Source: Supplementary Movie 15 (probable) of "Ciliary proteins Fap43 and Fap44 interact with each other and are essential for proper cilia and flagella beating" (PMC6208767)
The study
The authors tag, localise and delete two conserved WD-repeat proteins, Fap43p and Fap44p, mainly in the ciliate Tetrahymena thermophila, and also study insertion/deletion mutants of the unicellular green alga Chlamydomonas reinhardtii. They ask what these proteins do in motile cilia and flagella.

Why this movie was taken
It belongs to a short set (Movies 13-15) comparing the flagella of Chlamydomonas strains. The file carries no descriptive caption or label; from file order and size it is most likely a mutant lacking Fap43p or Fap44p, but which one is unsure, and wild type cannot be excluded. Single panel, transmitted light in greyscale, no fluorescent marker. The methods state that freely swimming cells were filmed at about 400 frames per second with a 20x objective and dark-field settings; whether that applies to this file is unsure. It has 10 frames; frame interval and scale are not given.

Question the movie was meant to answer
How do the flagella and the cell body of this strain move?

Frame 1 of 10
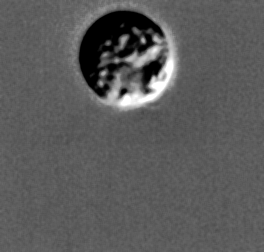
This is a single Chlamydomonas cell, a biflagellate alga whose rounded body is packed with a cup-shaped chloroplast and granules. Two flagella of roughly body length normally emerge from the anterior pole and pull the cell forward with a breaststroke, about 50-60 beats per second in wild type. Each flagellum bends because dynein arms slide its outer doublet microtubules against one another. Outer arms mainly set beat frequency, while inner arms, including the two-headed dynein I1/f, shape the waveform. Other work places Fap43p and Fap44p in the tether that links the I1/f motor heads to the doublet, so losing either could disturb how that motor is regulated. The movie asks whether this strain's flagella still bend and coordinate well enough to move the body; the strain itself is uncertain.

The cell body looks intact, with a smooth, nearly round outline and coarse internal structure that probably reflects chloroplast and storage granules, seen through strong optical shading. Neither flagellum can be traced with confidence: a faint wisp hugs the lower right margin and might be part of one, but it could equally be edge halo. The anterior pole is therefore unidentified, and one frame cannot show whether the cell is swimming or still.

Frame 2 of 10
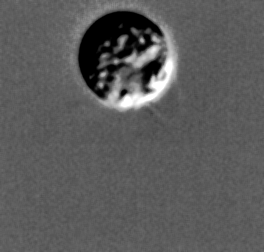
One flagellum is probably in early recovery, folded into a loop beside the cell, while the body stays almost still. A thin shaft now slants outward from the margin where the wisp lay, and a second faint line runs back along the neighbouring flank; the two converge a short way out, as one flagellum would if its base had swung forward while its outer part still trailed toward the rear. That favours reading the earlier wisp as flagellum rather than edge halo, and tentatively places the anterior pole at the shaft's base. Such a sharp bend needs active sliding between doublets in one stretch of the axoneme, because a flagellum merely drifting or pushed by flow would not fold this tightly. Folding keeps the slow-moving outer part close to the cell and so limits backward drag in wild type. The join between the two lines is faint, so a second flagellum on the flank is not excluded, and the interval is unknown.

The body shifts by less than one percent of its diameter, and its granules keep the same arrangement, so the cell neither rolls nor swims appreciably. At this scale, viscosity stops a cell almost as soon as thrust ceases, so little net force acted on it, unless the interval is only a fraction of a beat or the cell is held to the glass.

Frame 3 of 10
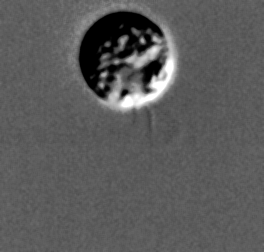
The longer flagellum is carrying its recovery stroke forward, with the bend moving away from the base. Its proximal shaft has swung from the outward slant to point nearly straight ahead, and a faint curved limb now lies well in front of the flank where the trailing part ran one frame ago, about 0.3 cell diameter further forward. The simplest reading is one folded flagellum whose bend travels outward and drags the rest after it, as a dynein-driven bend does when the region of active sliding moves toward the tip. Between the straight shaft and the curved limb the flagellum is too faint to trace, so their connection is inferred.

A second, shorter line leaves the same margin beside it and also points forward. This is probably the partner flagellum, which strengthens the placement of the anterior pole and hints that the two recover at similar times, though its earlier position is unclear. Only its proximal stretch is seen, so its apparent shortness says little about its real length. The body and its granules hardly shift, so this repositioning yields no clear propulsion, and a motor defect cannot be inferred.

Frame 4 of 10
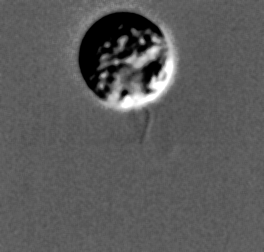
The longer flagellum is near the end of recovery, its base-side shaft extended in front of the cell while the bend has moved still further out. The shaft leaves the same anterior spot and, beyond a shallow bend near the cell, leans inward across the front toward the partner's side; it is now the most distinct seen so far. The faint outer limb has advanced again and lies beyond the end of the distinct shaft, so the fold seems to be opening toward the tip. With the granules unrotated, a turning body cannot explain this. A travelling zone of dynein-driven sliding is the likeliest cause, since it straightens the shaft behind the bend as it passes, although sparse sampling could hide intervening strokes.

The partner is reduced to a weak trace close to its former place, so it has probably moved or left focus, and coordination gains little support. The body again barely shifts, so this recovery produces little visible displacement. In a free wild-type cell recovery pushes the body slightly backward; adhesion, a short sampling interval or weak force would all fit its absence here.

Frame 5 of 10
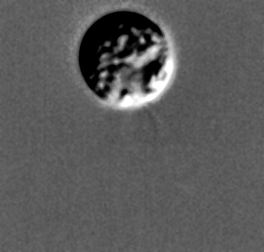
The longer flagellum has reversed its sweep and now points outward from the cell's long axis, probably starting a power stroke. Its base stays at the same anterior spot, but the proximal shaft has swung from its inward lean to an outward slant, while the faint distal part curves back toward the forward direction. A lagging outer portion is what viscous drag and base-to-tip bend spread would give if dyneins drive the base outward first. The recovering flagellum of the earlier frames instead trailed its outer part backward. The reversal also argues against steady drift, and supports active oscillation, though intervening strokes may have been missed.

The shaft is fainter, so it is probably moving fast during the exposure or leaving focus. A weak streak about 0.9 cell diameter in front of the base could be its unfolded tip, now that the recovery bend has run out; if so, the flagellum is close to body length. The partner is not clearly traceable, so coordination cannot be judged. The granules keep their arrangement and the body barely shifts, so the reversal brings no clear propulsion or rotation.

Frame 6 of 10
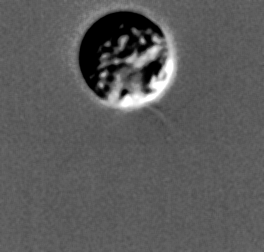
The longer flagellum is continuing its outward sweep, which strengthens the reading of a power stroke begun in the previous frame. From the same anterior spot, its proximal shaft now leans further sideways, away from the cell's long axis, while the outer part arcs back toward the forward direction. Two successive frames of base-led motion are what active sliding near the base would give, with viscous drag holding back the distal shaft. The doublets therefore still slide and bend, whichever strain this is; how normal the waveform is cannot be judged from part of one flagellum. The shaft is easier to follow than before, probably through better focus or slower motion.

A fainter streak slants outward from the opposite anterior flank, roughly mirroring the longer flagellum. It is probably the partner in its own power stroke, the first sign that both sweep apart together as in a breaststroke, though it lies close to the edge halo.

The body and its granules stay put. If frames were 2.5 ms apart, a free wild-type cell would probably advance visibly during a power stroke, so adhesion, weak thrust or a shorter interval remain likely.

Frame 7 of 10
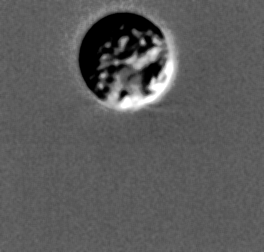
The longer flagellum has carried its power stroke further: its base still leaves the same anterior spot, but the visible shaft now points almost straight sideways, close to the cell margin. Three successive frames of outward rotation fit a sustained episode of dynein-driven sliding near the base. The shaft looks straighter and fainter than before. Its distal part cannot be followed, probably because of fast motion or loss of focus, so the full bend and amplitude remain unknown.

On the opposite anterior flank, the faint streak has also dropped closer to the margin, so both flagella probably swept outward and back over the same interval. That supports a two-sided breaststroke, but the partner's trace nearly merges with the edge halo.

The body and all its granules shift together toward the anterior side by little more than one percent of a cell diameter, without rotating. That is the direction in which backward-sweeping flagella should pull the cell. However, a drift of nearly the same size ran the same way during the recovery stroke, when the push should be backward, so this step cannot be credited to thrust with confidence, and stage drift or partial adhesion remain open.

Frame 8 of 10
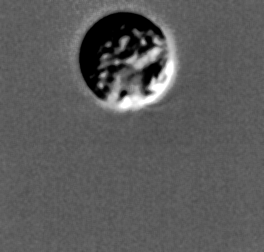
The longer flagellum is probably finishing its power stroke and settling back along the cell body. From the same anterior spot, the shaft now curves closely around the anterior flank, where one frame ago it pointed nearly straight sideways. Power-stroke rotation has carried the proximal shaft further back, and the new curvature may mark the approach to recovery, when wild-type flagella stay near the body to limit backward drag. The outer part fades, so bend propagation cannot be followed.

The pose begins to approach the body-hugging wisp of the first frame but does not yet match it, since the trace along the flank is shorter and less wrapped. A completed beat is therefore not shown, and no beat frequency can be taken from this frame.

On the partner's side, the outward streak has become uncertain, and a weak, short line points forward from the anterior margin. It could be the partner's shaft starting to swing forward, but it is too faint to assign by itself. The body and granules barely shift, giving no further evidence of thrust.

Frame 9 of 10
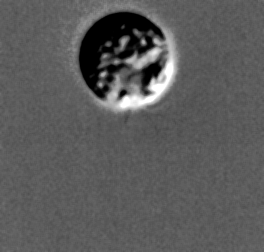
The partner flagellum has probably begun its recovery stroke slightly ahead of the longer one. A short, thin segment leaves the anterior margin on the partner's side and points forward, where only a weak line lay one frame ago. Because the partner's side last showed an outward and backward sweep, this is more likely the base swinging forward early in recovery than the extended pose at its end. Its visible length says little about its true length, since only the proximal stretch is distinct.

The longer flagellum still lies back along its flank, where a faint arc can be followed from the anterior margin toward the rear, so it is at the end of its power stroke or just turning. A small lead of one flagellum here need not be a defect: in wild type the pair is best synchronised in the power stroke and least so at the turn into recovery, where the cis flagellum starts slightly ahead [PMC3973360]. Without the eyespot and without more beats, neither a normal lag nor weakened coupling can be chosen.

The body and granules show no shift beyond frame-to-frame jitter, so there is no sign of net propulsion or rotation.

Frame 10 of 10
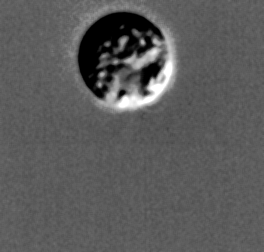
The longer flagellum has probably come round to the pose in which the movie began, lying close along the flank before recovery. A faint arc wraps the flank from the anterior margin toward the rear, and of all the later poses it matches the first frame best. If so, about one beat took nine intervals. At 2.5 ms per frame that would be roughly 44 beats per second, near or slightly below the usual wild-type rate, but the interval is unconfirmed and missed strokes cannot be excluded.

The partner's forward segment has weakened sharply, leaving only a faint line near the same place, so it has probably moved on or left focus. Its lead over the longer flagellum therefore rests on few frames and should be held loosely.

The body and granules shift together sideways by about one percent of a cell diameter, away from the longer flagellum's side, without rotating. Unequal flagellar forces could do this, but so could stage jitter.

Across the movie, at least one flagellum bends, reverses and probably returns to its starting pose, so its dyneins still work, yet the cell makes no clear progress. Without strain or interval, this cannot be assigned to loss of Fap43p or Fap44p.

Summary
Chlamydomonas* normally swims by breaststroke: dynein arms slide outer doublet microtubules, and attachments within the axoneme turn sliding into bends. Here, with time known only as frame number, one flagellum probably completes about one stroke while the cell body stays nearly still. In frame 1 a wisp hugs the body. In frame 2 the longer flagellum is probably folded in a loop, its base slanting outward and its outer part still lying back along the flank; through frames 3 and 4 the bend moves forward and outward as the shaft extends in front of the cell, a recovery stroke. It reverses in frame 5, and its base-led outward sweep continues through frames 6 and 7 while the outer shaft lags, as in a power stroke. By frames 8 and 9 it lies back along the flank, and in frame 10 it probably resembles frame 1 again. The partner points forward in frame 3, probably sweeps outward in frames 6 and 7, and starts forward again in frame 9. The granules keep their arrangement, so the body does not visibly roll, and it shifts only about two percent of its diameter, within possible stage jitter.

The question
This movie answers the question partly. At least one flagellum makes a two-phase beat: a folded recovery in frames 2 to 4 and an extended power stroke in frames 5 to 7. Faint mirrored traces in frames 6 and 7 suggest that both flagella sweep together, and frame 9 suggests that the partner turns into recovery first. The body neither swims nor rotates appreciably in frames 1 to 10. If frames 1 and 10 are the same phase, a beat takes about nine intervals; two companion *Chlamydomonas* films from this study repeat about every eight frames, but neither their strains nor the frame rates are confirmed. Full waveform, absolute frequency and swimming speed cannot be measured, because the outer shafts fade and the interval is unknown. With the strain unidentified and no labelled control, neither normal motility nor a defect from losing Fap43p or Fap44p can be concluded.

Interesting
First, the stroke moves the body remarkably little. In the two companion films the body rocks by about six to nine percent of its length or diameter, backward in recovery and forward in the power stroke; this cell shifts about two percent, and not in step with the strokes. It may be stuck to the glass or weakly propelled. I am confident of the small movement, not its cause. Tracking free and pipette-held cells with flow tracers would separate these.

Second, in frame 9 the partner probably starts recovery while the longer flagellum still lies along its flank. In wild type the pair is least synchronised at just this turn, with the cis flagellum slightly ahead [PMC3973360], so this may be a normal lag rather than poor coupling. Confidence is low. Filming many beats with both flagella in focus, and marking the eyespot to identify cis and trans flagella, would test it.

Third, the flagellum only looks short. Its clearest stretch, in frames 3 and 4, is about 0.4 cell diameter, but the folded path in frame 2 and a weak streak ahead of the cell in frame 5 suggest roughly 0.9 diameter, close to normal. Confidence is moderate, because both depend on faint traces; measuring fixed, acetylated-tubulin-stained flagella would settle it.

